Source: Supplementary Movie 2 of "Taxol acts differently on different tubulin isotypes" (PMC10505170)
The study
The authors make purified microtubules from single, defined tubulin isotypes, expressed in insect cells, and compare their behaviour in vitro with and without the drug taxol, which binds β tubulin inside the microtubule.

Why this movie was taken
It shows zebrafish (Dr) α1β4 tubulin, 12 µM, assembling in 500 nM taxol with GTP; a companion movie shows human α1β3 tubulin under the same conditions. There are no cells. Microtubules are grown from short, stable porcine brain GMPCPP seeds fixed to the glass of a flow cell at 30 °C. Imaging is dark-field: the α1β4 tubulin is unlabelled and microtubules appear as pale lines by scattered light. Single panel, greyscale. The bright round spots are not identified by the paper. The printed clock (min:sec) runs from 00:00 to 29:55. The methods give 1 s frame intervals for dynamics recordings; the interval between frames in this file is not stated. Scale bar 10 µm.

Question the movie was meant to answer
How do microtubules of this isotype behave over time in this taxol concentration, in their length, ends and shape?

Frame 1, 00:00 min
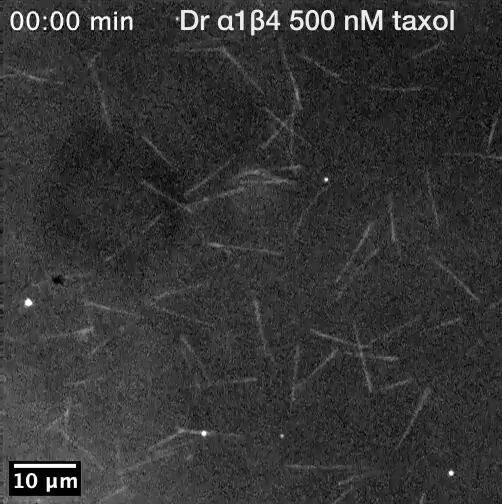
Each line is a microtubule, a hollow tube of α1β4 tubulin dimers joined head to tail into protofilaments, extending from a porcine GMPCPP seed anchored to the glass. GTP-tubulin adds at both ends, faster at the plus end. Hydrolysis of GTP in the lattice then stores strain, so a microtubule that loses its GTP cap normally shrinks abruptly, back to the stable seed. Taxol binds β tubulin on the lumenal side and, in work with brain tubulin, stabilises the lattice against this collapse. With no cells or associated proteins here, any change in length, ends or shape must come from the tubulin, the drug, the seeds or the surface. The test is whether 500 nM taxol simply steadies this isotype or alters how it grows and holds together.

At clock zero many separate microtubules are already present, mostly about 5–12 µm long and nearly straight, as expected of stiff tubes. Some of that length has probably grown before recording began, although seed and extension cannot be told apart reliably without a label. Several are brighter at one end and fade toward the other, perhaps because the free extension fluctuates away from the glass. Apparent bends, such as those in the lower left, could be two microtubules meeting. One frame cannot show which ends are growing or shrinking.

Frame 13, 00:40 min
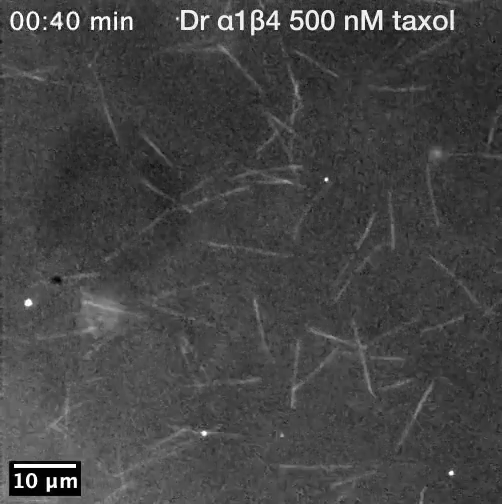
Most microtubules are still assembling: α1β4 dimers are adding to their ends faster than they leave. The gently sloping one near the centre lengthens by about 1 µm at one end and a little less at the other, and several neighbours gain up to 1 µm at one end and 0–0.5 µm at the other. The usual inequality suggests a faster plus end, although without a polarity mark this is only an inference. It also supports the earlier idea that these filaments carry dynamic extensions.

I see no catastrophe, the sudden loss of the stabilising cap followed by rapid depolymerisation. The paired oblique microtubules right of centre look broken or faint along their lower arms at 40 s, but both arms are whole in the surrounding seconds. Lattice lost by depolymerisation could not be rebuilt that fast, so faint free extensions are fluctuating in and out of focus. Forty seconds is too short to say that 500 nM taxol has abolished shrinkage. The lattices remain mostly straight, with no clear splitting or curling ends.

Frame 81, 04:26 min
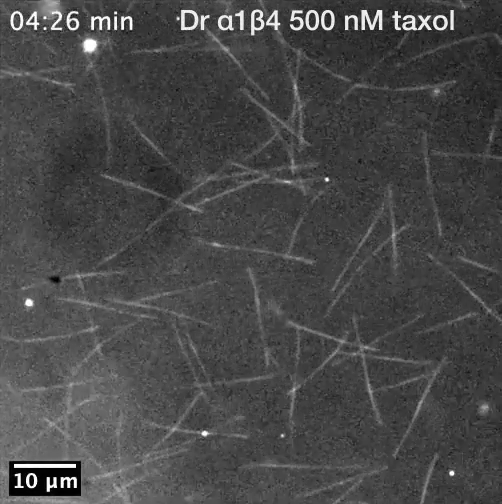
Assembly now dominates: α1β4 dimers keep adding to most ends, and no microtubule convincingly loses length. The oblique one at lower right gains roughly 4–5 µm at its upper end but only about 1–1.5 µm at its lower end, and a steep one below the centre shows a similar bias. Its repetition strengthens the case for fast plus and slow minus ends. Five well-followed fast ends average a strikingly uniform 1.2–1.4 µm/min, and the slow ends about 0.3–0.6 µm/min, as expected when all draw on the same tubulin pool.

The paired oblique microtubules keep both arms and end several micrometres longer than before, with no shrinkage episode.

Longer extensions now cross, and some curve gently. At upper right, one curved microtubule and a second, straighter one have grown until their ends almost meet, so together they begin to look like a single arc. Thermal bending and contact with the glass could explain gentle curvature, so it need not reflect a taxol effect on the lattice. Fork-like shapes look like crossings rather than split tubes.

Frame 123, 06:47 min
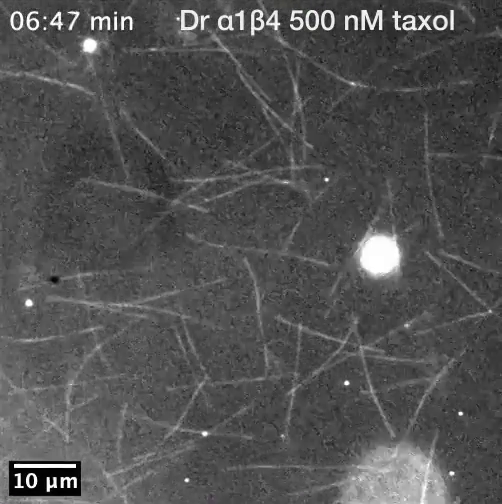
The α1β4 microtubules keep elongating, mainly from one end. The steep one in the lower right adds about 2–3 µm at its lower end while its upper end barely moves, and a near-vertical one at right adds about 3 µm only at its top. The gently sloping one near the centre gains about 2.5–3 µm at one end and 1 µm at the other. Fast ends now average about 0.7–1.3 µm/min, on the whole slower than before, perhaps because growing polymer is using up free tubulin. I see no convincing catastrophe: fading segments lack a clear, lasting retreat, and a drifting bright body of unknown nature hides parts of the paired microtubules.

Curvature is becoming more than flexing. The steep microtubule just below the centre, nearly straight earlier, now turns by about 15° a short way below its upper end, with the arm beyond always leaning to the same side. Thermal motion should tilt an arm of this length by only a few degrees, and to both sides, if the tube has its usual millimetre-scale stiffness. A contact with the glass or a lattice that is itself bent there would hold such a turn. Taxol binding is one possible cause of a bent lattice, but nothing here shows where the drug is.

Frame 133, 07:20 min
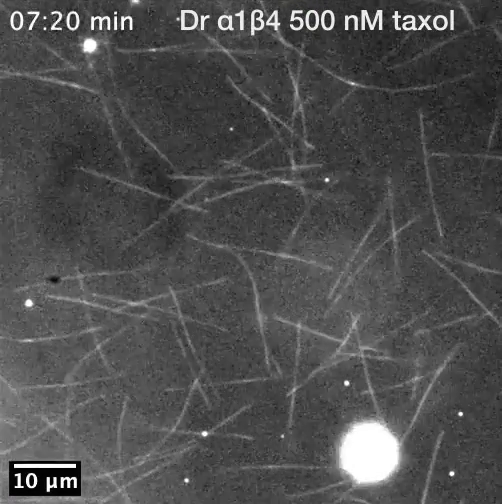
Over these 33 seconds the α1β4 microtubules show little clear net growth. At the earlier fast-end rate they should add less than 1 µm, close to the uncertainty set by their wavering ends, and I see no convincing catastrophe. One microtubule at left of centre seems several micrometres longer at its upper end, too fast for the growth seen so far, so a free extension has probably swung back into focus. The paired oblique microtubules are intact now that the bright body has drifted off them.

Shape is the more telling feature. The microtubule just below the centre stays bent near its top, turning 12–20° to the same side throughout, while its lower end still looks forked, as it already did when shorter. Protofilament sheets could be separating there, but a second microtubule lying alongside is at least as likely. Persistent bending suggests surface attachment or a curved lattice, whereas purely thermal bends should keep changing. Taxol's role in either remains a guess.

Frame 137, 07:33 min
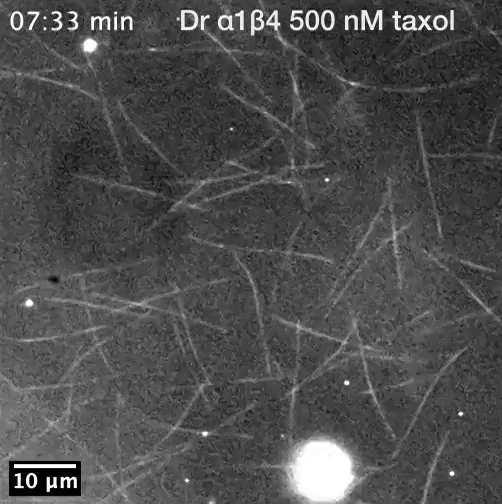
The α1β4 microtubules mostly flex over these 13 seconds. At the earlier fast-end rate they should add only about 0.3 µm, too little to separate from the motion of their ends, and none shows a clear, lasting loss. The steep lower-right microtubule reveals more of its lower end because the bright body drifts off it, so that is not growth.

Two kinds of curvature coexist. The tips of several extensions swing within seconds, as expected of free ends buffeted by solvent. Beneath that motion, two lattices keep a bend at a fixed place and to a fixed side: the microtubule just below the centre stays at about 15–18°, and the oblique one at lower right keeps a turn of roughly 10° near its upper end even as its tip wavers. A fluctuation that never straightens the tube is better explained by a localised kink in the lattice or a point of attachment than by heat alone. The long arc at upper right is different: it is two microtubules that have grown together end over end, so its shape is partly the meeting angle.

The apparent fork below the centre persists, but its short second branch is not clearly joined to the main shaft, so a neighbouring microtubule is likelier than splitting.

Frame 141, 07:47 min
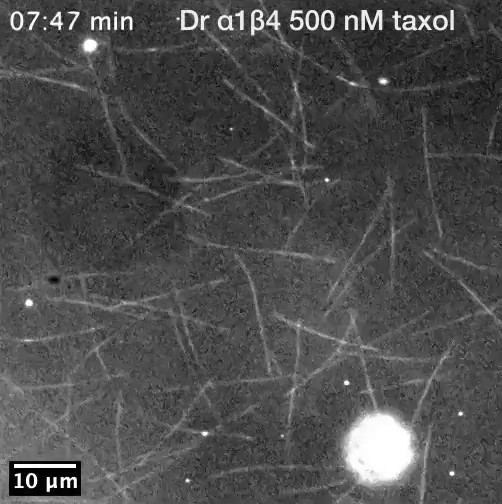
The α1β4 microtubules keep flexing about fixed points, with no resolvable net gain or loss over these 14 seconds. The short steep one near the lower right edge swings its upper end by about 2 µm and becomes nearly upright, while its lower part moves much less. Anchorage at a seed or another surface contact, with solvent buffeting the free extension, would explain the pivoting, but the swing is large for so short and stiff a tube, so a compliant hinge or a soft stretch of lattice is also possible.

The oblique microtubule at lower right looks shorter at its bent upper end, but that end had faded and reappeared along the way, so I would not call it shrinkage; the bright body now covers part of the region near its lower end. The microtubule just below the centre keeps its upper arm turned 12–20° to the same side, so its bend is a standing feature on which the flexing is superimposed. At its lower end, the apparent second branch briefly becomes indistinct and returns, which fits a separate, fluctuating neighbour better than protofilaments splitting.

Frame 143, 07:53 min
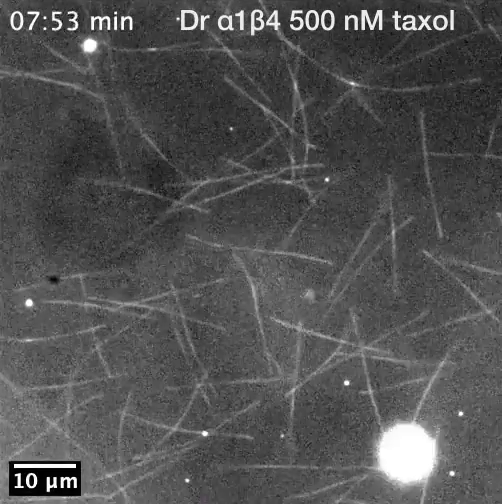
The α1β4 microtubules show no resolvable growth or shrinkage over these 6 seconds, as expected when the fast ends would add only about 0.1 µm; thermal flexing dominates again. In the lower left, the microtubule passing a small bright spot becomes visible several micrometres farther toward its upper end. That is far too fast for assembly at the earlier rates, so an existing extension has probably come back into focus.

Below the centre, the fork is momentarily indistinct: the shaft appears to run smoothly into the former side branch, leaving only a stub of the other prong. I leaned too firmly toward a separate neighbour, because one flexible end caught in two positions could also have looked forked. Either explanation fits this rapid change better than a stable split between protofilaments. Higher up, the same shaft keeps its bend of about 15° while its ends move. The oblique lower-right microtubule wavers at its tip but likewise still turns the same way, so both seem to flex around a standing bend rather than around a straight line.

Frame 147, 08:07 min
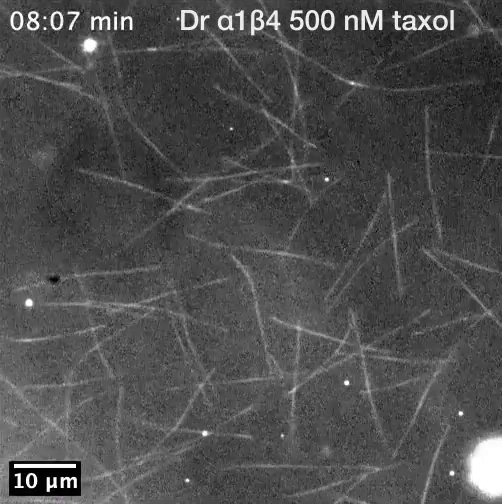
The α1β4 lattices keep flexing in solvent without resolvable assembly or loss, since the fast ends should add only about 0.2–0.3 µm in these 14 seconds. Where the bright body drifts away, the lower ends of the steep and oblique lower-right microtubules reappear intact, so there is no sign of catastrophe there. The microtubule beside the dark spot at left shows about 7 µm more of its far end, which must be an existing extension returning to focus rather than growth.

Fast and standing curvature are now separable. The oblique microtubule's tip swings and fades within seconds, which fits thermal motion of a free extension, yet the turn below that tip averages about 10° and never changes side. The microtubule below the centre swings between about 12° and 21° near its top, again without passing through straight. A stiff tube fluctuating about a straight rest shape should cross zero, so these two probably have bent rest shapes, set either by contacts with the glass or by the lattice. The lower end of the central one again looks faintly forked; this recurrence fits a moving tip or a fluctuating neighbour, but does not exclude frayed protofilaments.

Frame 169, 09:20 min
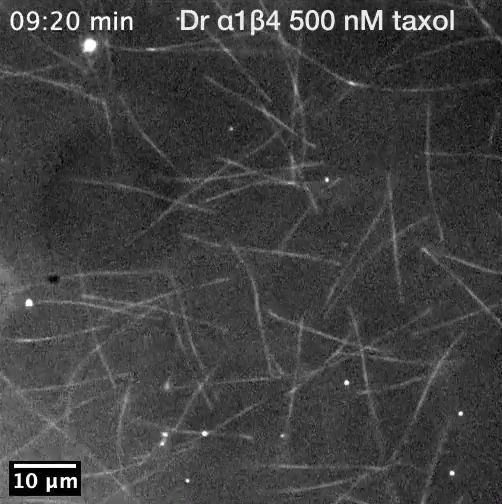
Over these 73 seconds, α1β4 dimers have again added enough length to resolve growth above thermal flexing. The oblique microtubule in the upper centre becomes about 2 µm longer at its faint upper end while its lower end stays put, and the steep one right of centre gains about 1 µm only at its lower end. The best-followed fast ends average about 0.6–0.8 µm/min over this stretch of the recording, slower than the first minutes but with the same one-sided bias. The earlier standstill probably reflected short intervals rather than arrested assembly, and I see no convincing catastrophe.

The lattices are also more visibly bent. The right-hand member of the paired oblique microtubules now turns toward its upper end, and the oblique lower-right one is bowed to the same side as before. The microtubule below the centre still holds its bend of about 15°. Greater free length makes thermal bending easier, but it should not favour one side or one place along the tube, so a built-in or anchored bend fits better. A microtubule-like line briefly crosses the lower-right one near 08:43, then disappears, probably an unattached filament drifting through. The fork below the centre persists, still unresolved between splitting and overlap.

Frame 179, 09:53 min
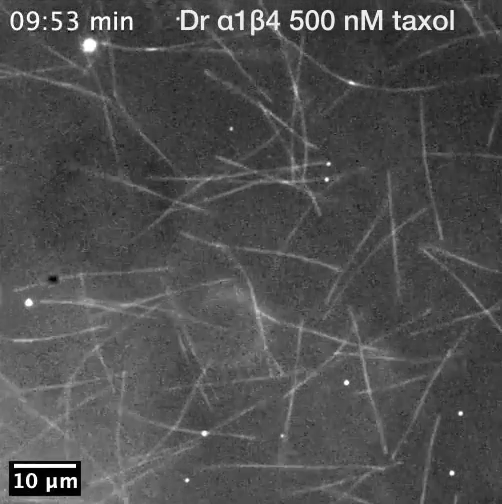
Thermal flexing and contact between α1β4 microtubules dominate these 33 seconds. The fast ends should add about 0.5–1 µm, too little to separate from their wavering, and none shows a lasting retreat. The nearly horizontal microtubule near the bottom becomes visible about 10 µm farther along, so an existing extension, or another filament in line with it, has probably come into focus.

The curved microtubule below the centre now meets the upper-left end of its oblique neighbour. The gap closed within about 7 seconds, too fast for growth alone, so flexing probably brought them together. The contact looks like a branch, but two microtubules touching or overlapping need no lattice splitting. It persists to the end of the interval, so they may be stuck together.

The fork at the curved microtubule's lower end merges into a single line and then separates again. I was wrong to say it simply persists. This reversibility fits moving, overlapping ends better than progressive protofilament splitting, though fraying is not excluded.

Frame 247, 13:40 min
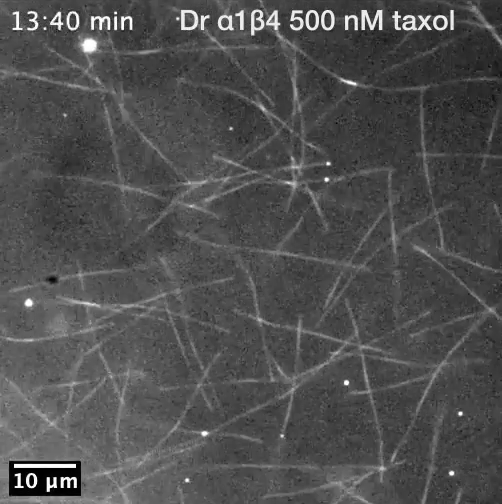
The α1β4 microtubules grow well beyond the range of flexing over these nearly four minutes. The steep one at lower right adds about 4–5 µm at its lower end but only about 1 µm at its upper end, and the gently sloping one near the centre gains about 4 µm at its right end. These fast ends average about 1.0–1.3 µm/min, not far below the first minutes, so free tubulin has probably not run out.

Below the centre, the oblique neighbour's upper-left end now extends about 4 µm past the curved microtubule. The branch-like contact has become an X, so it was two overlapping microtubules, not a split lattice. The fork beneath merged and reopened again, still without progressive splitting.

Bends persist while the tubes lengthen. The curved microtubule below the centre still turns by about 12–15° at the same place, and the lower-right oblique one keeps its turn with a longer arm beyond it. A thermal bend would wander along the tube, so these are better read as kinks, whatever holds them. Elsewhere, two nearly aligned filaments now look continuous; overlap is as likely as end-to-end joining. The near-vertical microtubule below the centre fades beyond a small spot, but without a clear retreat I would not call it catastrophe.

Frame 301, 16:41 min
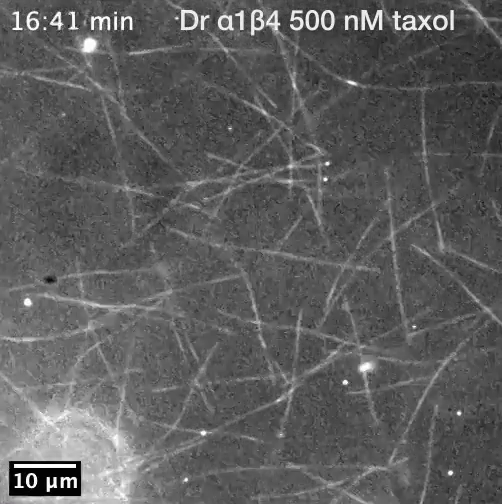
Α1β4 dimers are still adding to some ends, but gains are smaller than before. The steep microtubule right of centre extends its lower end by roughly 3 µm while its upper end stays put, about 1 µm/min. The gently sloping one near the centre gains only about 2 µm at its right end, after about 4 µm over the previous interval. Growth may be slowing as free tubulin falls, but faint, wavering ends make that tentative.

The steep lower-right microtubule, previously a steady grower, now ends about 7–9 µm higher. Its lower arm was whole until about 15:10 and then dimmed from the tip upward over some 80 seconds. A retreat of 5–7 µm/min could be depolymerisation, but the end blurs as it goes rather than staying sharp, so the arm may instead be tilting out of focus; staying short would be the test.

The left-hand curved microtubule's tip repeatedly reaches toward the bright spot and fades, as expected of a flexing extension. The fork below the centre still shows no progressive splitting, and the bend above it is unchanged. A large, unidentified scattering body drifts in at lower left, hiding microtubules there.

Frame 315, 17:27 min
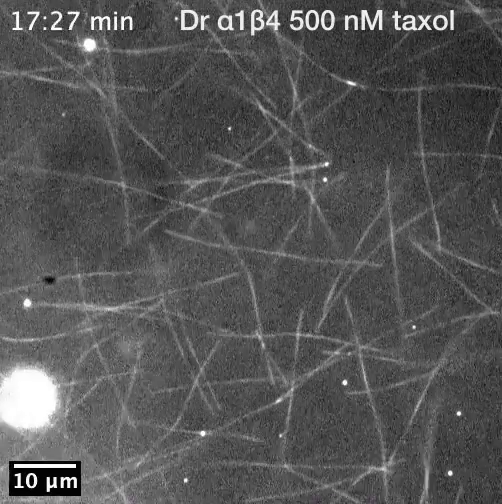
The steep α1β4 microtubule at lower right did not depolymerise. Its lower arm is visible again within about 6 seconds and stays, now reaching more than 10 µm beyond where it seemed to end. Growth near 1 µm/min cannot rebuild that much lattice, so the extension had left focus; my possible catastrophe at 16:41 was wrong.

Thermal flexing dominates these 46 seconds. The fast ends should add only about 0.8 µm, and I see no clear gain or lasting loss. Below the centre, the oblique neighbour's free upper-left end swings down by roughly 4 µm, and its crossing shifts about 2 µm along the curved microtubule. That argues against the two being firmly stuck at one point, as I suggested earlier. The left-hand microtubule's tip meets the bright spot, swings off and returns, so any binding there is weak or absent.

The fork below the centre remains, still without clear progressive splitting. The large scattering body has become compact, uncovering continuous lattices nearby.

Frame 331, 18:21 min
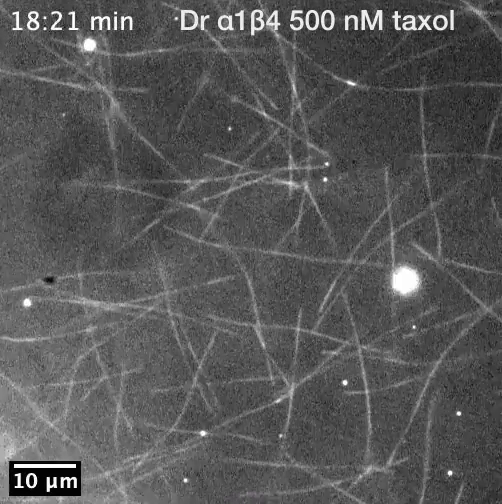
The α1β4 microtubules mainly flex over these 54 seconds, with no convincing shrinkage. Fast ends should add only about 0.9–1 µm; the gently sloping one near the centre may gain that at its right end, but a drifting scattering body arrives beside it and makes the tip uncertain.

The steep microtubule at lower right bows, its lower arm swinging sideways by about 3 µm while its upper part moves much less. Its end is faint beyond the bend, so apparent shortening probably reflects posture and focus. Below the centre, the oblique neighbour's free end swings back up by about 2 µm and its crossing slides back along the curved microtubule, further evidence that they are not stuck at one point. The left-hand tip again alternates between touching the bright spot and lying off it.

The fork below the centre stays open without clearly lengthening upward, giving no evidence of progressive protofilament splitting. At lower left, a long continuous lattice emerges once the large body leaves.

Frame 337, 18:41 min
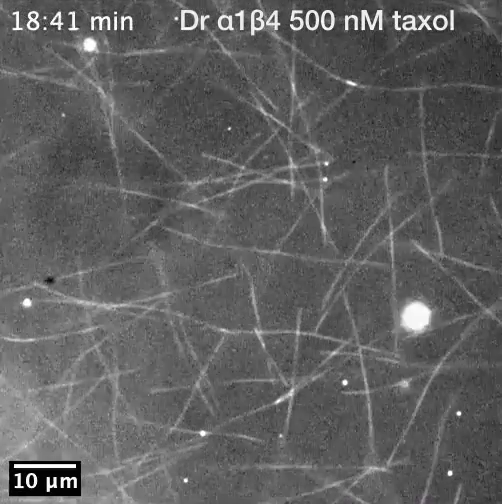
Thermal motion of already assembled α1β4 lattices dominates these 20 seconds; the fast ends should add only about 0.3–0.4 µm, and none shows a lasting retreat. The steep microtubule right of centre becomes visible about 6 µm farther along its lower arm. That is far too fast for assembly, so a dim, unfocused extension has probably come back into focus. The short steep microtubule near the lower right edge swings its upper end sideways by about 3 µm while its lower part stays put, again as if pivoting about an anchored region.

In the crowded area above the centre, an inverted V rearranges within seconds as a near-vertical filament appears between its arms. Overlapping, flexing microtubules fit this better than protofilaments splitting. The left-hand tip leaves the bright spot and rises toward the dark one, so that contact remains reversible. Below the centre, the fork's side branch fades without lengthening, while the oblique neighbour appears continuous with a filament to its left; alignment is as plausible as joining.

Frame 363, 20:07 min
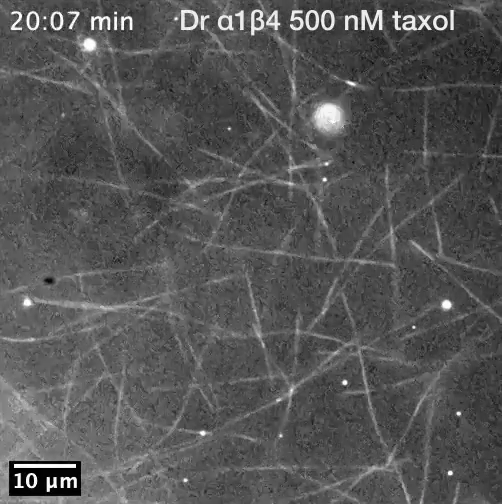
Flexing of long, already assembled α1β4 extensions still outweighs visible growth over these 86 seconds. Fast ends should add about 1.4 µm. The gently sloping microtubule near the centre gains at most about 1 µm at its right end, while that tip swings by 2 µm or more, so slower growth remains possible but unproven.

Below the two small spots right of centre, two filaments open into an inverted V, merge and reopen within tens of seconds. Such reversibility fits separate, flexing microtubules better than a splitting lattice. Near the lower right edge, the oblique microtubule bends more sharply and the short steep one now meets it near the bend; whether they stick or merely overlap is unclear. The left-hand tip is back at its bright spot.

The steep microtubule right of centre fades along its lower arm, and the near-vertical one at right fades in its middle. Loss of focus is likelier than catastrophe or breakage, because neither shows a tracked retreat or displaced fragments.

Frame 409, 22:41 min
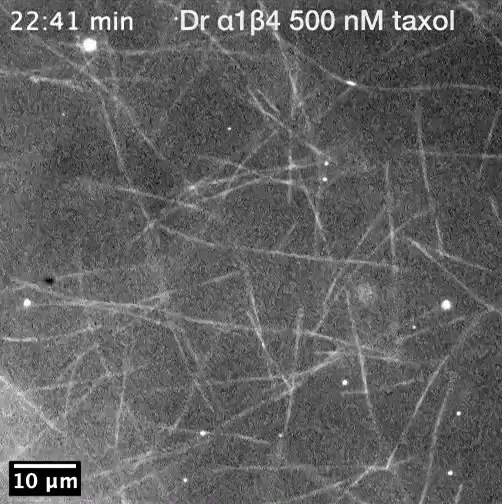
Assembly of α1β4 continues at a reduced pace rather than stopping. The gently sloping microtubule near the centre gains about 2 µm at its right end in these 154 seconds, roughly 0.6–0.9 µm/min against about 1.3 µm/min in the first minutes. The tip often dims as it crosses other filaments, so it can look stalled in any one view. Its other end now meets a crossing filament, and length beyond that point cannot be assigned to it. Falling free tubulin would explain slower growth, though a direct effect of taxol on the tip is possible.

The near-vertical microtubule at right is continuous again, so its middle had not broken. The steep one right of centre still shows a shortened lower arm, but I see no tracked retreat, so catastrophe remains unproven.

The microtubule below the centre largely straightens. Its upper arm, tilted about 15° to one side since 06:47, now stands within about 5–8° of the shaft. The kink may have relaxed in the lattice, or a surface contact may have let go. The paired right-hand microtubule keeps its turn of about 15°, so this is not a general release. The left-hand bundle now separates into two lines, one passing the dark spot and one reaching the bright spot, so its swinging "tip" may have been two microtubules.

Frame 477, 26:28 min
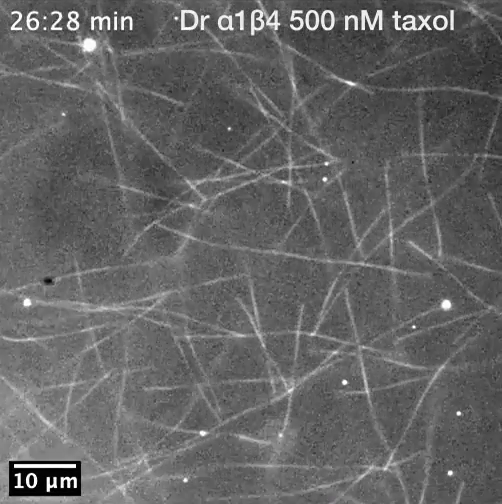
Α1β4 dimers are still adding to ends, so assembly has not reached a lasting stop. The gently sloping microtubule near the centre gains about 3–4 µm at its right end, spread over the interval at close to 0.9 µm/min. At lower right, the steep microtubule now reaches the oblique one's lower end and seems to continue past it, though returning focus may account for part of that. The shortened arm right of centre is dimly visible again by 23:18, so that was not catastrophe.

Below the centre, two shafts now diverge both above and below a shared segment, and the left one has lengthened past the crossing by its own steady growth. The fork is therefore best read as two microtubules crossing at a shallow angle, not protofilaments splitting. At upper right, a straight end has grown out past the bright spot, confirming that the arc is two overlapping microtubules.

Standing bends remain elsewhere: the right-hand paired microtubule still turns by about 15°, and the near-vertical one at right by about 8°, each at the same place and to the same side as before. Several lines about 10 µm long also appear, too fast for growth at these rates; existing microtubules have probably entered focus.

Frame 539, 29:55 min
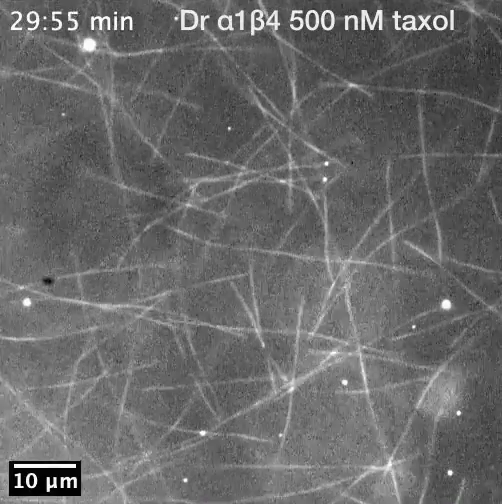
Α1β4 dimers are still adding to some ends after 30 minutes. The left arm of the fork below the centre gains about 2–3 µm at its upper tip in small steps, and the near-vertical microtubule beside it gains about 1 µm. At well under 1 µm/min, these may be slower ends or growth limited by falling free tubulin. The steep microtubule below the two small spots seems to add several micrometres at its lower end as it swings into a curved neighbour, but their overlap makes its length uncertain.

A gap now interrupts the shaft below the fork. It had come and gone earlier, and no piece drifts away or retreats, so loss of focus is likelier than breakage. The left-hand filament leaves its bright spot again.

Across the movie I found no catastrophe that held up, no curling ends and no progressive splitting. That fits a lattice stabilised by taxol while still able to grow. What did change is shape: initially almost straight tubes acquired kinks, some of which kept their place and side for ten to twenty minutes while the tubes flexed around them. Random thermal bending does not do that. A one-sided or patchy change in the lattice would, and so could sparse contacts with the glass; this movie alone cannot separate them.

